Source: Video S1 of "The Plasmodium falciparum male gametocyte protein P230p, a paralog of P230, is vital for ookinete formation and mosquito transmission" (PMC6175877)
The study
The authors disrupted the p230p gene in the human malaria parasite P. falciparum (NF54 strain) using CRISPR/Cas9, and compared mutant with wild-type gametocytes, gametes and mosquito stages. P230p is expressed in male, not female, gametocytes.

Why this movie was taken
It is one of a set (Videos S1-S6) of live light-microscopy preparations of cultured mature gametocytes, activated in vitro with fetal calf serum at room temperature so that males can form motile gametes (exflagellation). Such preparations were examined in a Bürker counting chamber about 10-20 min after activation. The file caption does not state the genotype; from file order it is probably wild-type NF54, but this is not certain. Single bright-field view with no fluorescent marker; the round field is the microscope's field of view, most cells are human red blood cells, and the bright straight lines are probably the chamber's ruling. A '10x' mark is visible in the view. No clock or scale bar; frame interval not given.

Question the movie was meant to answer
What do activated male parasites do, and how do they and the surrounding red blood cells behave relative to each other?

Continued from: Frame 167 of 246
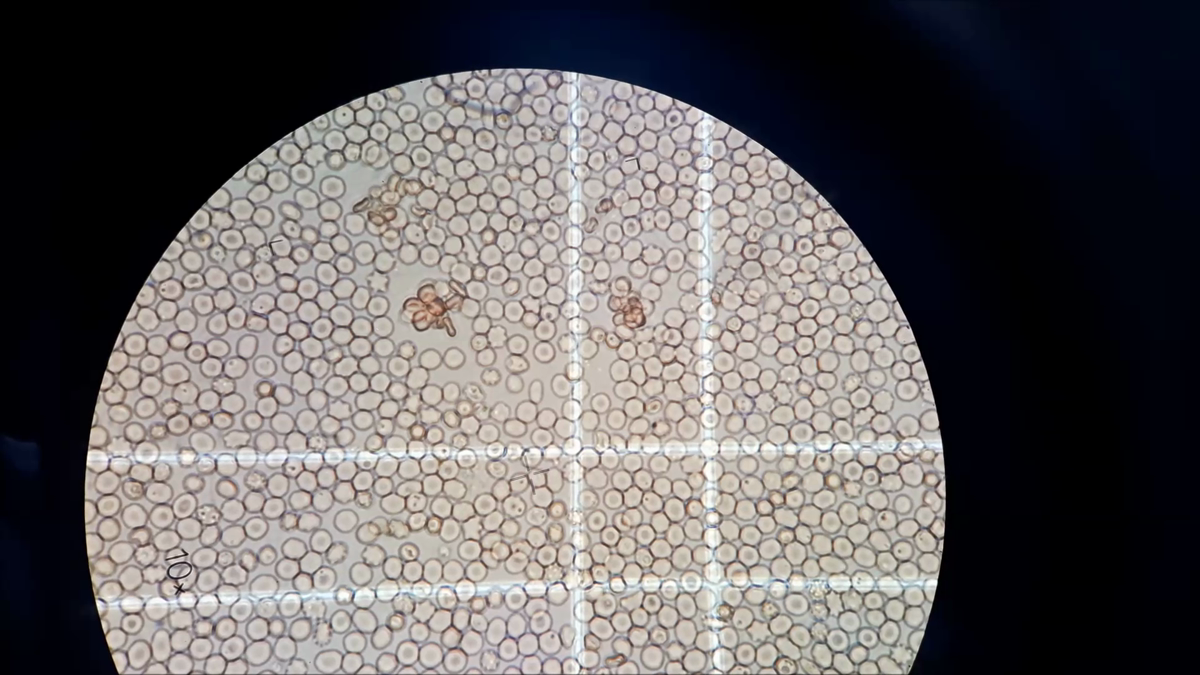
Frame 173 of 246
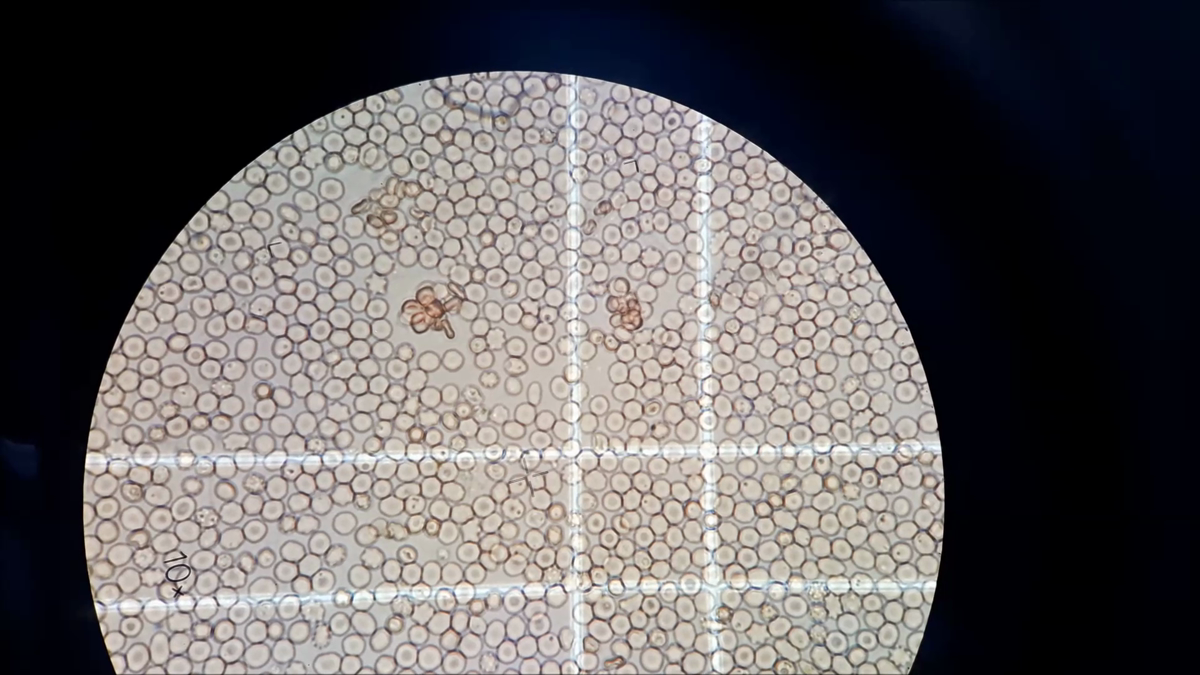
The outer disc completes its approach and comes to rest against the smaller compact clump. Since it began to move it has been carried about 6 micrometres, or 0.8 of a cell diameter, if a red cell is taken as 7.5 micrometres wide. It now sits face-on beside the dotted disc. This movement toward the clump, one disc at a time while neighbours on the far side stay settled, is what recruitment into an exflagellation centre should look like, although contact does not yet prove attachment. The bundle's own cells repack but neither spread nor tighten clearly.

In the loosest clump, the central cells shift slightly, while the slender cell stays at the margin, so its contacts still seem flexible. The larger rosette keeps its arrangement, and the small outlying group is nearly still. No red cell is released, and no flagellum is resolved.

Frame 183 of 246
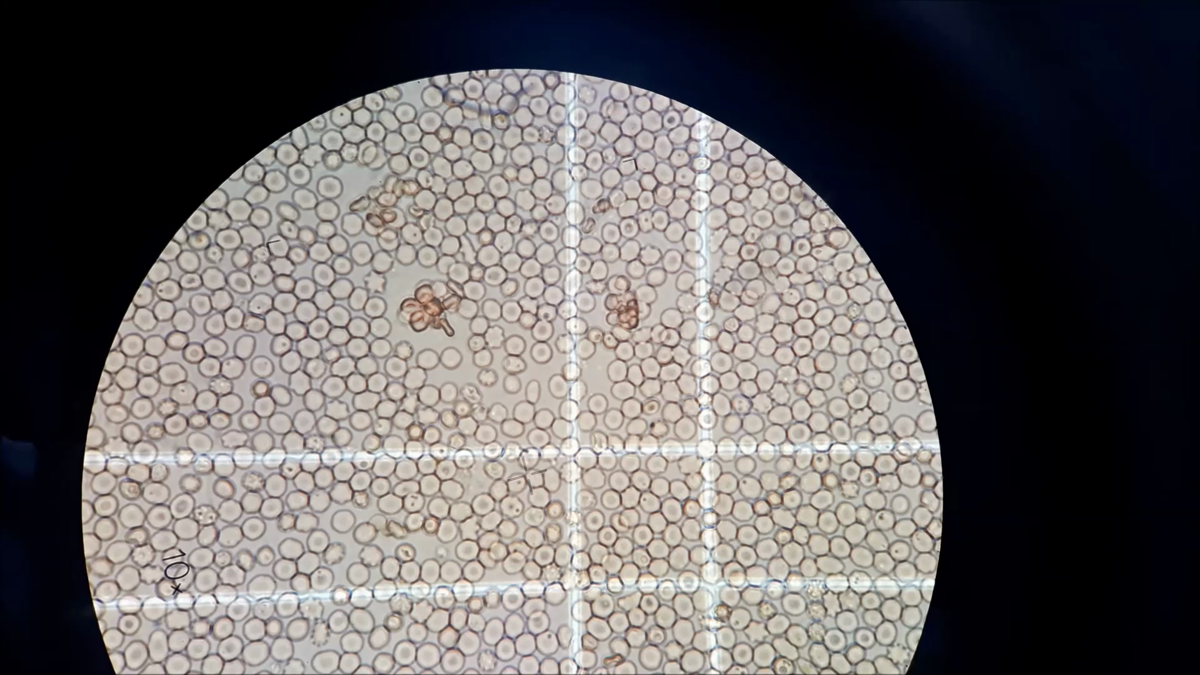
The bound red cells in the smaller compact clump are drawn into a narrower, steeper column. The bundle's footprint shrinks by about a seventh over these frames, and its darkest cells line up on edge along the side where the two pale discs lie. Those discs stay pressed against it. The small dot visible in the lower one marks it as the cell already flipped up twice, and the upper one is the recent arrival, so neither is a mere bystander. The narrowing fits a male whose gametes are still pulling on red cells they hold.

In the loosest clump, the cells change tilt and overlap, and the slender marginal cell broadens and becomes fainter while staying in place, probably turning on a flexible contact. In the small outlying group, the broad second cell begins to narrow against the pale body. The larger rosette keeps its cells and overall arrangement, including the one projecting outward, so any force inside it remains small. The surrounding monolayer holds its neighbours, and no flagellum is resolved.

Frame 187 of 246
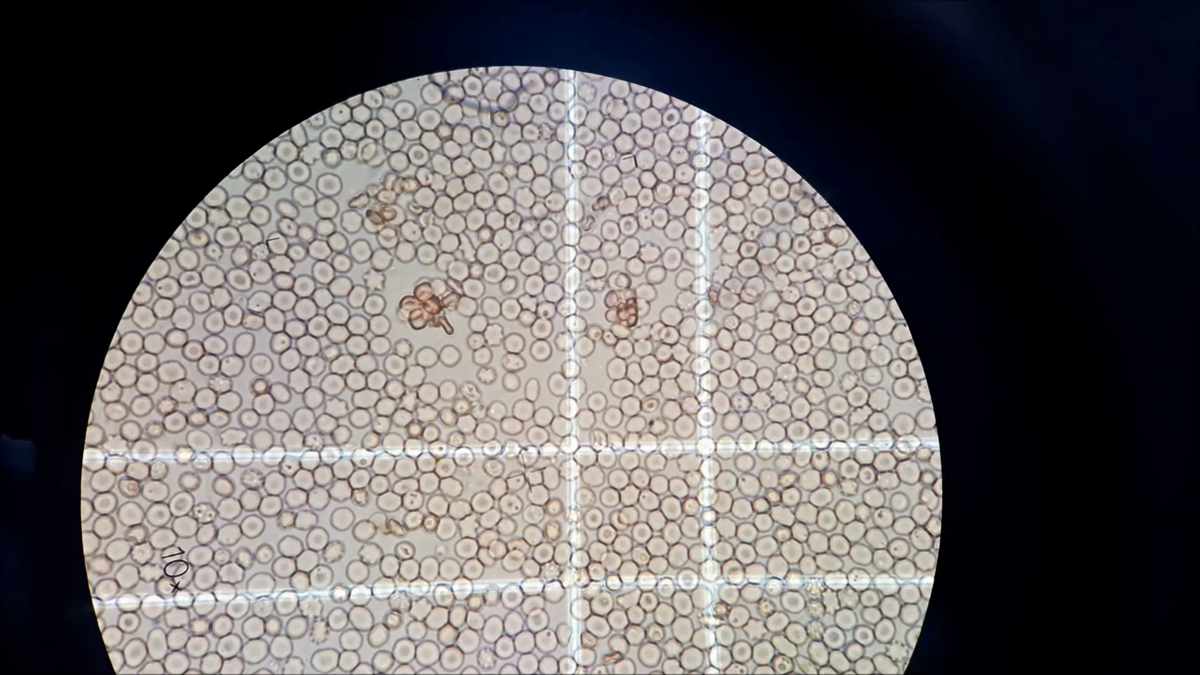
The bound red cells stay held in all three clumps over this very short interval, with only slight movement, so adhesion clearly doesn't depend on vigorous pulling at every moment. In the loosest clump, one steeply tilted cell changes its overlap with its neighbour, and the marginal cell still points outward but now shows a broad oblique face. This is consistent with weak tugging by a male or its gametes on flexible contacts, though a change this small could also be passive rocking.

The smaller compact clump stays gathered in its narrow column and repacks slightly, with both pale discs still pressed against its side. Even now its cells change about twice as much as those of the similarly dense rosette, so a weak internal force probably persists. The larger rosette keeps its petal-like arrangement and projecting cell, so any male inside it is still exerting little visible force. Settled discs and crenated cells around the clumps keep their neighbours. No red cell is captured or released and no flagellum is resolved.

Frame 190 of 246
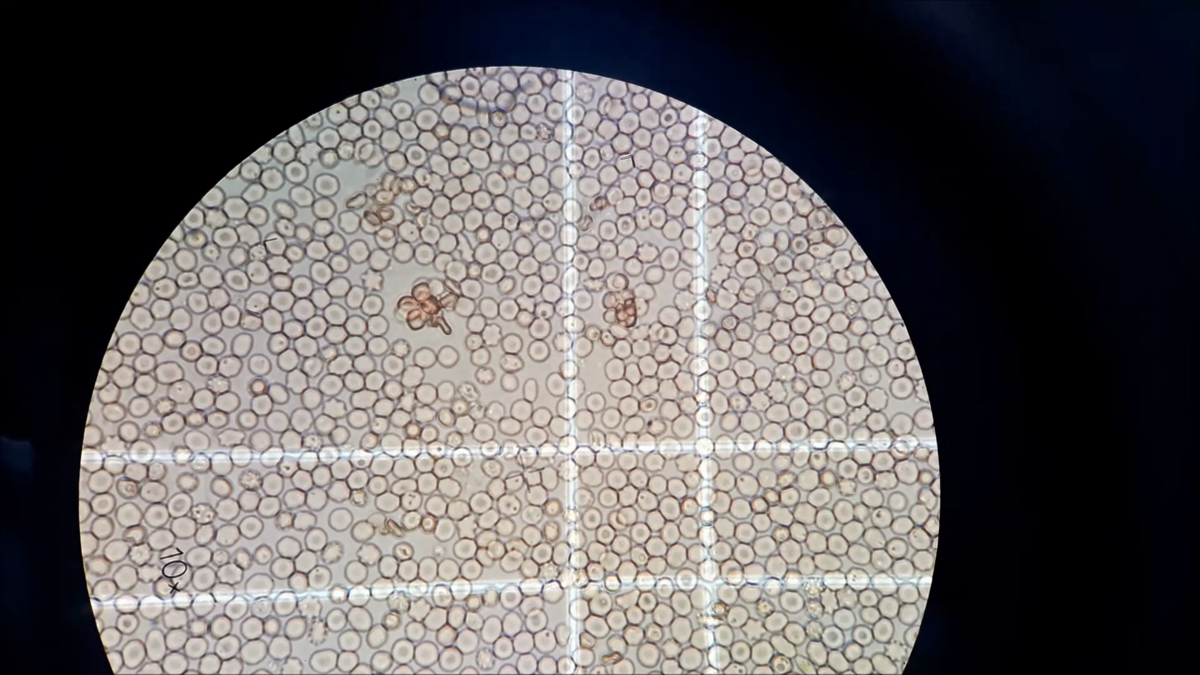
The red cells in the smaller compact clump are nudged against one another again but stay bound, so the small force acting there is well within what their attachments can bear. Over these few frames the darkest, most tilted cells on one side change their overlap slightly, while the two pale discs alongside keep their places. The rosette, just as densely packed, hardly moves over the same frames, so settling of a pile explains this poorly and a weak tug from a male or its gametes at the core is more likely.

The loosest clump and the larger rosette keep their arrangement, including the rosette's projecting cell, and the two cells of the small outlying group shift only slightly. The surrounding monolayer also holds its neighbours, and its slight common shift with the ruling is drift of the view. No red cell is captured or released, and no flagellum is resolved.

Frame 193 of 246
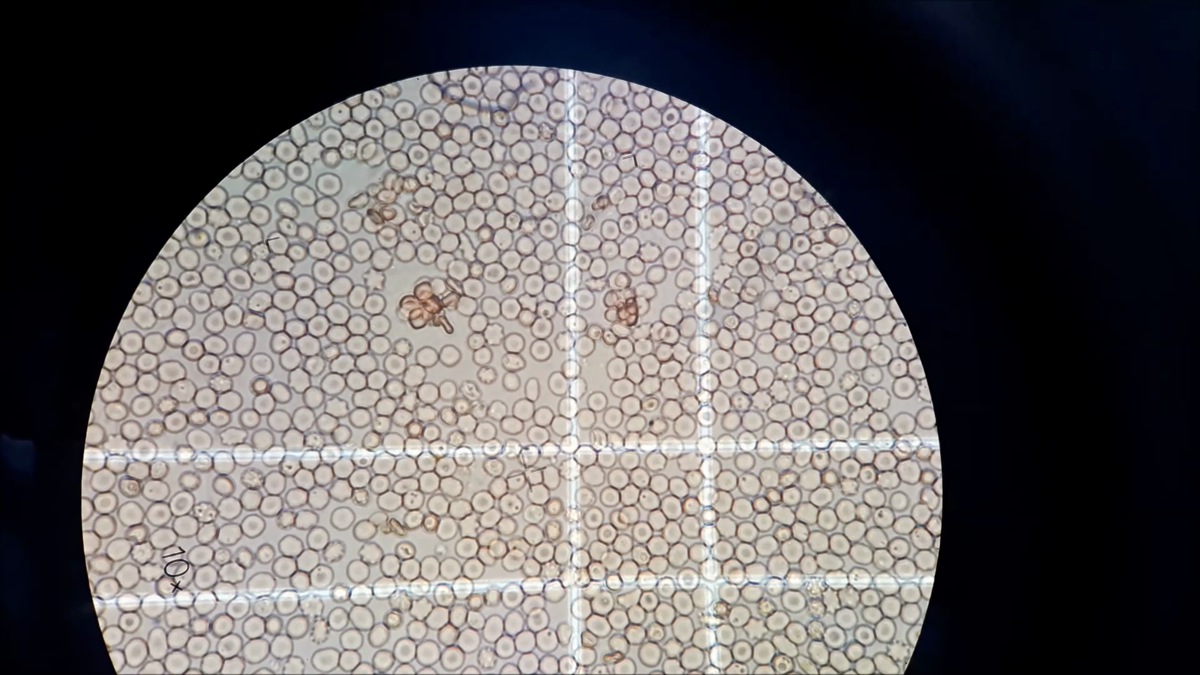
The red cells in all three clumps stay bound, and their arrangement barely changes over these three frames. In the smaller compact clump, the darkest, overlapping cells shift slightly against one another, but the bundle neither opens nor tightens and the pale discs beside it keep their places. Small as it is, this movement is still more than twice that in the rosette and about three times that in most settled discs, so it exceeds the passive rocking seen around it and fits a male tugging weakly. The larger rosette keeps its petal-like arrangement and projecting cell, and the loosest clump keeps its tilted cells.

The small outlying group is almost at rest. The settled discs, crenated cells and granular cells hold their neighbours, moving only together with the ruling as the view drifts. The attachments therefore persist through a quiet spell, with no red cell captured or released and no flagellum resolved.

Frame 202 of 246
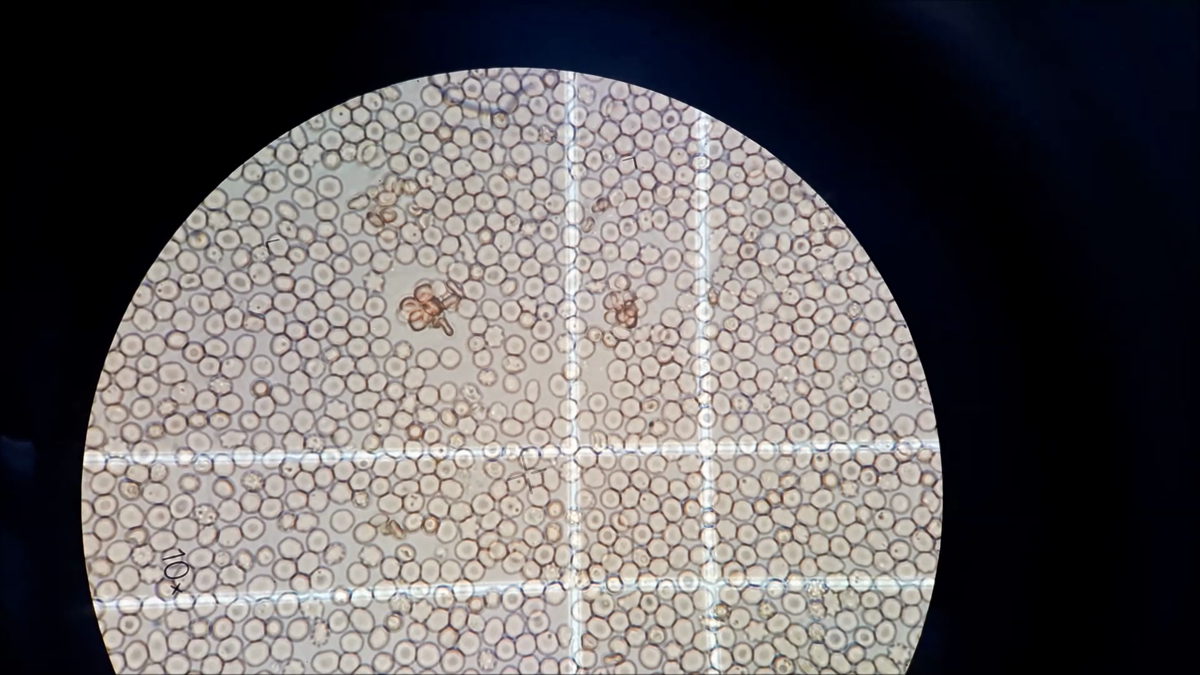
The male presumably at the core of the smaller compact clump is probably still moving its bound red cells. The steep, overlapping cells repack into somewhat rounder profiles, but the bundle keeps its narrow footprint, so it is being reshuffled rather than opened. The two pale discs beside it stay in contact and hardly move. A small reshuffle like this could be elastic relaxation once a pull eases, as much as a fresh push, so it shows changing load on lasting bonds rather than beating itself.

In the loosest clump, the cells change tilt slightly without any leaving, in keeping with few, flexible contacts. In the small outlying group, the first red cell begins to tilt up while its partner stands near edge-on beside the pale body. The larger rosette keeps its petal-like arrangement and projecting cell, so its contacts hold with little visible force. The surrounding monolayer keeps its neighbours, no red cell is clearly captured or released, and no flagellum is resolved.

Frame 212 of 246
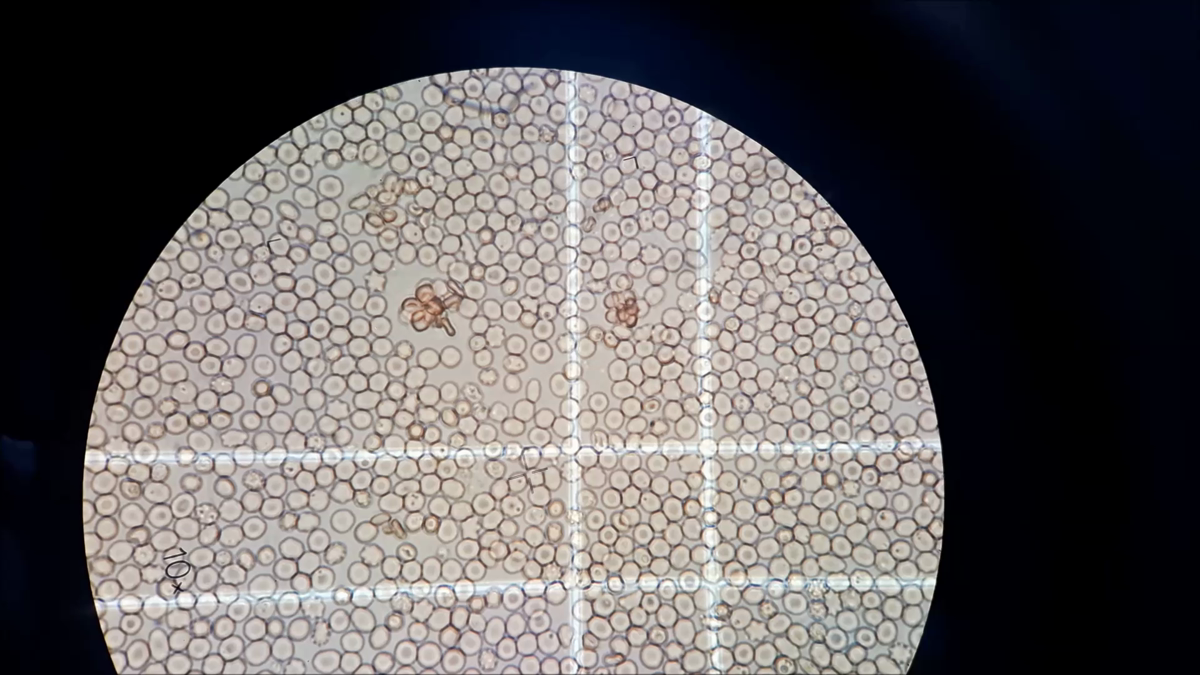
The smaller compact clump pushes back the disc it had recently drawn in. From about frame 203 the outer pale disc moves away from the bundle by roughly a third of a cell diameter and becomes slightly oval, while the dotted disc stays at the clump's side. Over the same frames the bundle loosens: its footprint grows and its cells separate into a small rosette of overlapping profiles. A spreading gamete or the widening pile itself could be pushing the disc outward. A reversal like this shows that the disc was not firmly fixed, so its recruitment was partial.

In the loosest clump, the dark central cell rolls to a broader, paler profile, and the marginal cell still points outward, as expected of cells held by a few flexible contacts. The larger rosette keeps its petal-like arrangement and projecting cells, so its bonds hold with little visible force.

Discs on the far side keep their neighbours, which again places the movement within the clump. No flagellum is resolved.

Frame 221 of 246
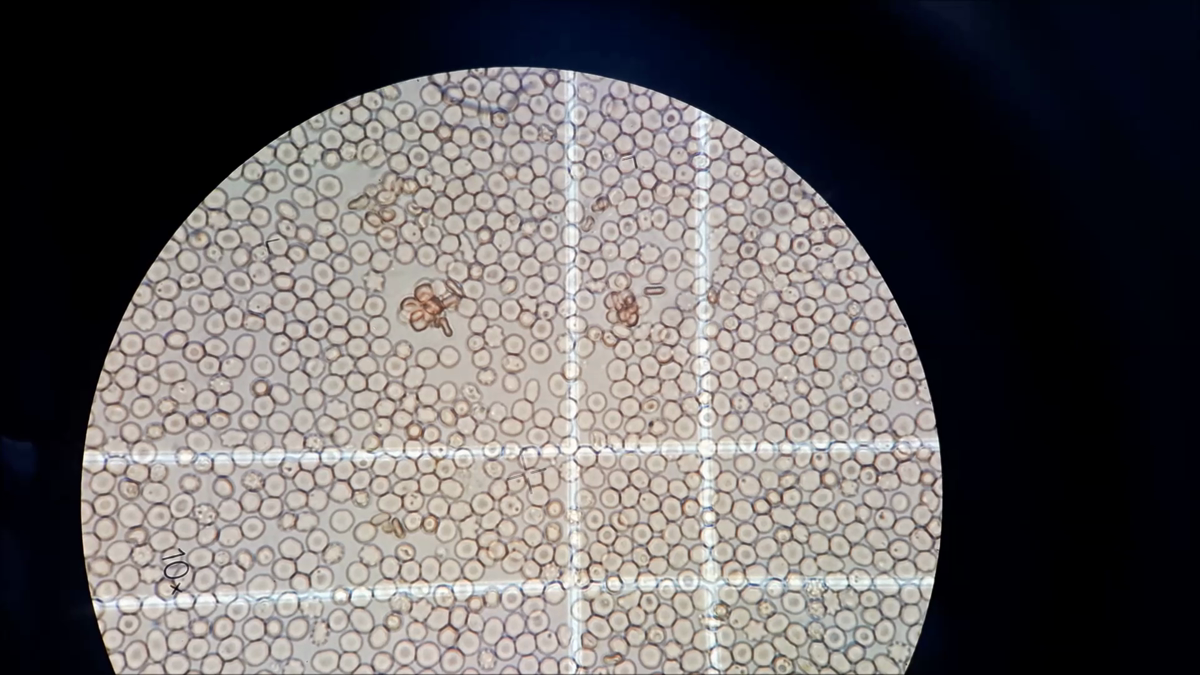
The red cell that the smaller compact clump drew in and pushed back is suddenly tipped onto its edge. Its face-on profile turns oval from about frame 213 and is a crisp, narrow bar by frame 218, swinging through a modest angle about one cell width from the bundle. The dotted disc and others around it stay flat, which argues against flow. It is the second cell beside this clump to be flipped up in this way, so a gamete reaching out from the male, still tethered or already free, is probably levering these cells one after another, though no flagellum is resolved.

The bundle itself repacks but stays bound. In the loosest clump the marginal cell narrows. In the small outlying group, the second red cell stands sharply edge-on with the pale body against its side and the first cell tilted beside it. The larger rosette holds together, its projecting cell changing angle only slightly. Whether the tipped cell is still attached or only struck is unclear.

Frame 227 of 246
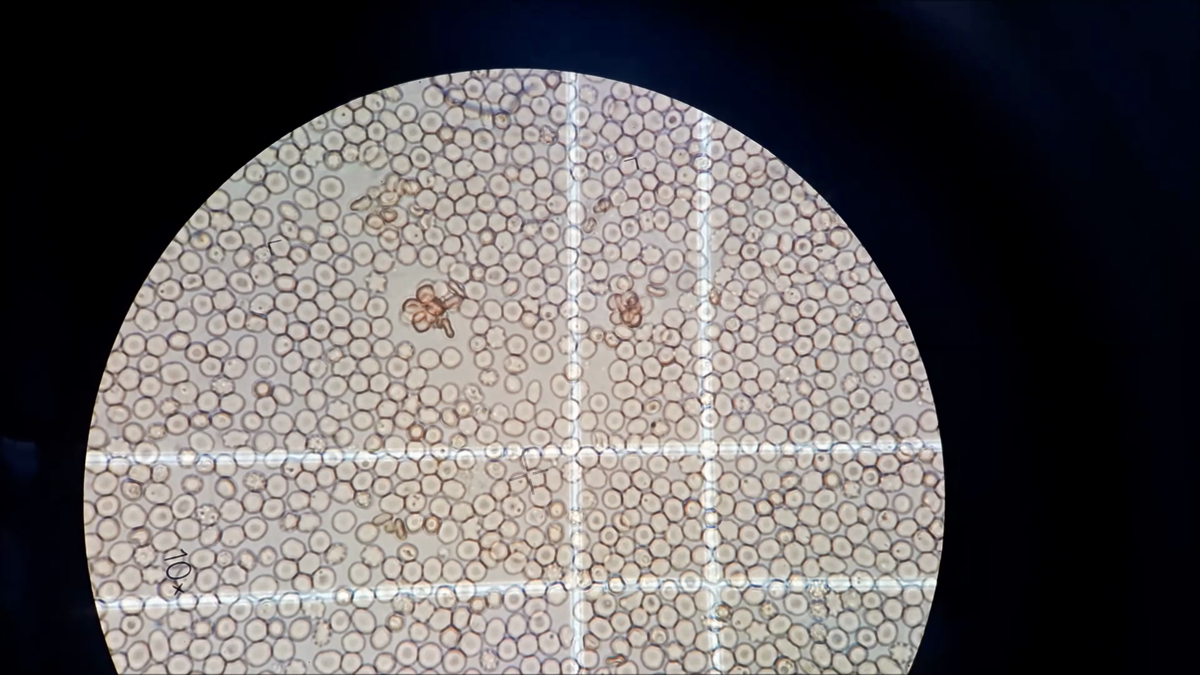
The red cell tipped up beside the smaller compact clump stays nearly on edge but bends. Its straight bar becomes a shallow, bowed and slightly broader profile, still about one cell width from the bundle. Bending while on edge means that something is pressing on it or holding it part-way along, as a gamete wrapped against it would do, although a cupped red cell turning slightly could look similar. It neither falls flat nor is pulled in. The flat discs around it, including the dotted one between it and the bundle, keep their places, so flow remains unlikely.

The bundle stays bound and repacks slightly, in keeping with a varying pull from a male at its core. The larger rosette, the loosest clump and the small outlying group hold together with little change. No red cell is clearly gained or lost, and no flagellum is resolved.

